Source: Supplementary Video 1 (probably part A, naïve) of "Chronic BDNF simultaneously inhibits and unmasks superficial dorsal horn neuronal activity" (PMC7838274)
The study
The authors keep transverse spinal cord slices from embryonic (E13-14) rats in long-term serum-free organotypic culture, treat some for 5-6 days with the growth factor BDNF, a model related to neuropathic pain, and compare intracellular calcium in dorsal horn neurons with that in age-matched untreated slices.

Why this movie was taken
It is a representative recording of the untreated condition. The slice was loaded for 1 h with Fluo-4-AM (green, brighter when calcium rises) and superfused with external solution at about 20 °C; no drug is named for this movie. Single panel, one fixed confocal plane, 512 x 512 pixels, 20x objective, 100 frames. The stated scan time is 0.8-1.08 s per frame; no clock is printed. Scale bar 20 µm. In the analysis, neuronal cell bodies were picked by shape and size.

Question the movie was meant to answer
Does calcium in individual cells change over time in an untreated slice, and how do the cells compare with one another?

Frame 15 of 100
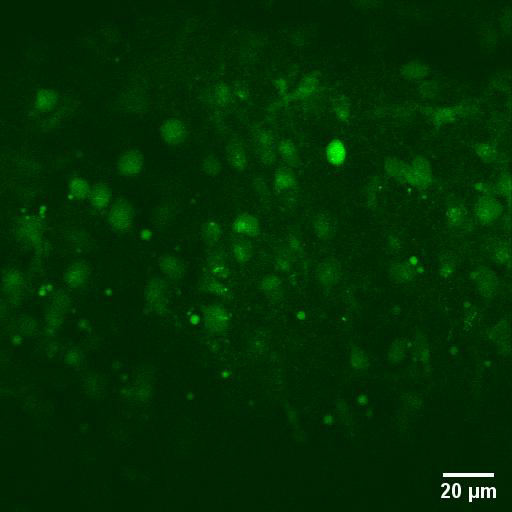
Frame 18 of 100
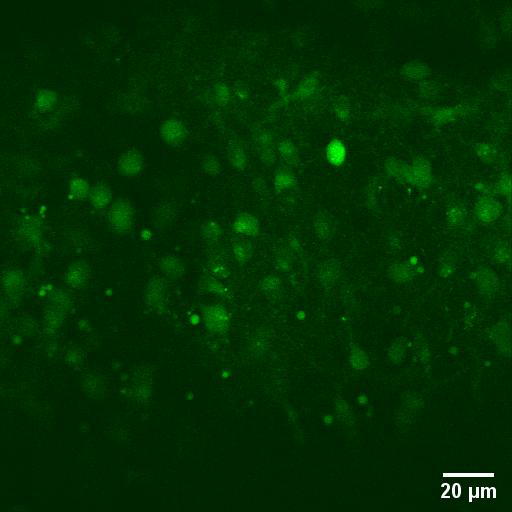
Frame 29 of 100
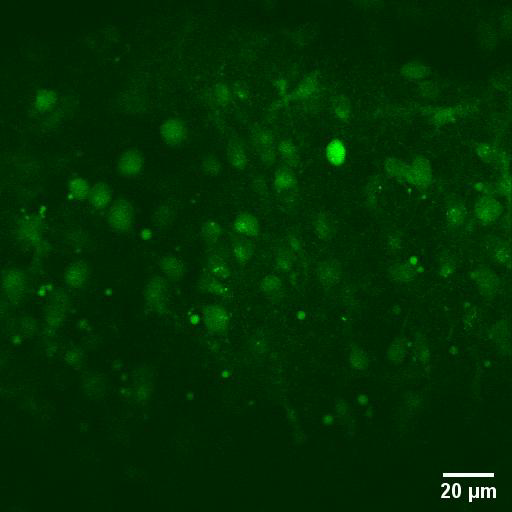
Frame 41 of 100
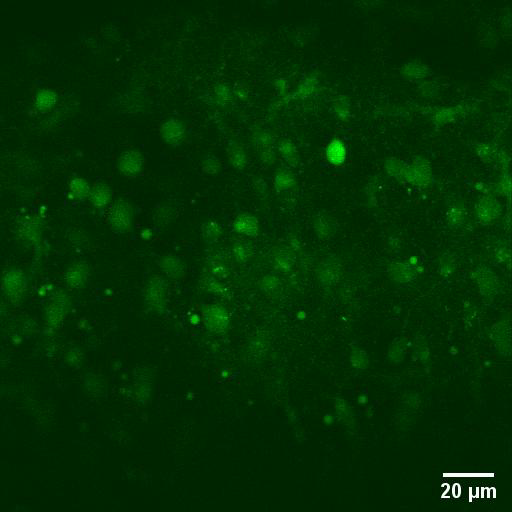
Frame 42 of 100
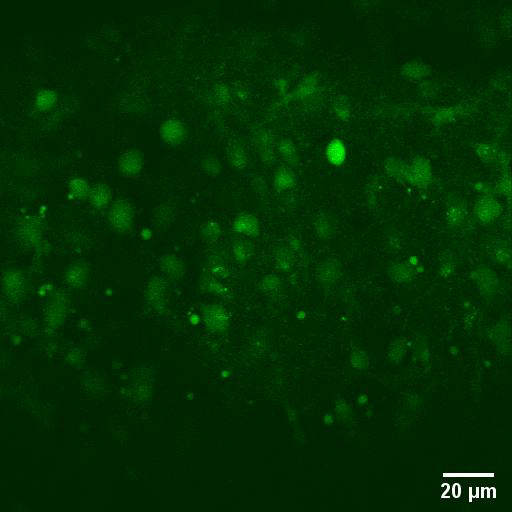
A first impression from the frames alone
A distant set of cells makes two joint sustained calcium rises, then none. Seen: the edge cell gains about 75% near frame 19 and about 90% near frame 32. Each rise lasts about 5-7 s, far longer than the network's brief bursts. The oval cell and the dim soma start in the same scans both times. No third large rise follows to frame 100, although other cells keep bursting and the edge cell still makes changes of 5-8%. Inference: this sparse subnetwork may use a plateau mode, such as persistent inward current, NMDA-driven spiking or store-prolonged calcium, that can switch on and off independently of the general bursts. The small upper central soma joined the first onset but started several scans later in the second, so the coupling is not rigid. Only two events were recorded, so chance alignment with a third shared input remains possible.

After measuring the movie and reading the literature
Four cells share two long calcium rises
In one untreated slice of cultured rat spinal cord, four of 88 measured cell bodies, up to 142 µm apart, twice brightened at nearly the same time and stayed bright for about 4-9 scans, and the long rises did not return in the rest of the 100-frame movie.

What cannot be tested here comes first. There are two events in one naïve movie, no drugs, and no second naïve movie, so neither repetition nor mechanism is established.

The observation itself is real. A soma at the left edge brightens by 71% at frames 18-19 and 96% at 31-33, staying above half height for 6 and 8 scans. An oval soma 142 µm away and a dim soma 82 µm away start within about one scan of it both times. A fourth faint cell joins both, noisily. The upper central cell joins the first and is five scans late for the second. After frame 45 the edge cell never exceeds 10%. Annuli stay flat, drift is half a pixel, and the edge cell is unsaturated.

By count, 4 of 88 measured bodies share both onsets. Three partners persist at thresholds of 0.10-0.20, but only the dim one survives a stricter noise criterion. Allowing for the fact that cells lock to network bursts, the coincidence has p=4.5e-5 under the permissive criterion; all tests were chosen after viewing.

The rises are not separate from network activity. Both begin on field-wide events, and two partners also answer ordinary bursts, though the edge cell hardly does. Deconvolution suggests continued input in the edge cell to frames 23 and 38. Three of three strictly defined repeat bursters are silent at frames 28-40. That silence begins before the second rise and has no equivalent in the first, when bursters fired, so reciprocal inhibition is a weak lead only.

The simplest inference is two unusually long network bursts that recruit a few cells. Bursts of 100 ms to tens of seconds are known in cultured spinal slices (PMC7198714). Intrinsic plateaus triggered by a common burst remain possible, glial calcium less so. The reader's proposal of a plateau mode switching independently of the bursts is not supported: the rises start on bursts.

The paper plots one naïve neuron with long flat-topped rises (Fig 3B1) without comment, and I found no group sharing them in the text and figures opened. Supplementary Fig 1, with raw naïve traces, could not be opened. The other movie, probably BDNF-treated, has brief synchronous events in its active cells, which with one slice per condition says nothing about treatment.

What remains new is small: identified dorsal horn somata sharing two seconds-long rises, in one movie.

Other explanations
1) Intrinsic plateau in each cell (persistent inward current, calcium or NMDA), triggered by a common burst: about 22%. For: near all-or-none edge cell, unequal offsets. Against: the same two bursts were chosen by four cells. Not separable from the best explanation without blockers.
2) Glial or store-driven calcium: about 9%. For: seconds-long events; Fluo-4-AM also loads glia; identity unverified. Against: onset within about one scan over 142 µm, most of the edge rise in one or two scans; edge cell is a compact soma.
3) Chance alignment: about 7%. Against: p=4.5e-5 and raster order. For: only two events, tests made after viewing, and only one partner under the strict criterion.
4) Motion, focus, light or bleed: about 2%. Against: flat annuli, 0.5 px drift.

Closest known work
Nearest opened: PMC7198714 (passages): embryonic rodent spinal slice cultures make network bursts of 100 ms to tens of seconds (mean 10.4 s), dependent on recurrent excitation and persistent sodium current. Same: culture type and time scale. Differs: mainly ventral, electrode arrays, no identified somata. Left as new: four identified dorsal horn somata sharing two long calcium rises, in one movie. PMC7838274 (source, opened): long rises in one naïve cell, Fig 3B1, no partners shown. PMC10661801 (opened, passages, 21): synchronous dorsal horn calcium transients in mouse slice cultures, multi-peaked bursts after conditioned medium. PMC6021406 (opened, passages, 20): intrinsic bursting in superficial dorsal horn; spikes only. PMC9539274 (opened by keyword, nothing relevant, 28). Abstract or search opening only: PMC12206439 (coordinated population events), PMC13441080 (plateau bistability model).

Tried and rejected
Bleed, drift, saturation, repeated frames (1, 6); slow dye decay alone (18); long joint rises in the other movie (5, 18). Free time shifts were too lenient, so a burst-conditional test was added (26). A stricter onset criterion cut partners from three to one (33). The automated width detector gave false long events in dim cells (18). A general pause of fast cells during both rises was rejected: it fails for the first (18, 33). The earlier statement that most weaker cells also answer ordinary bursts was dropped because it was not counted.

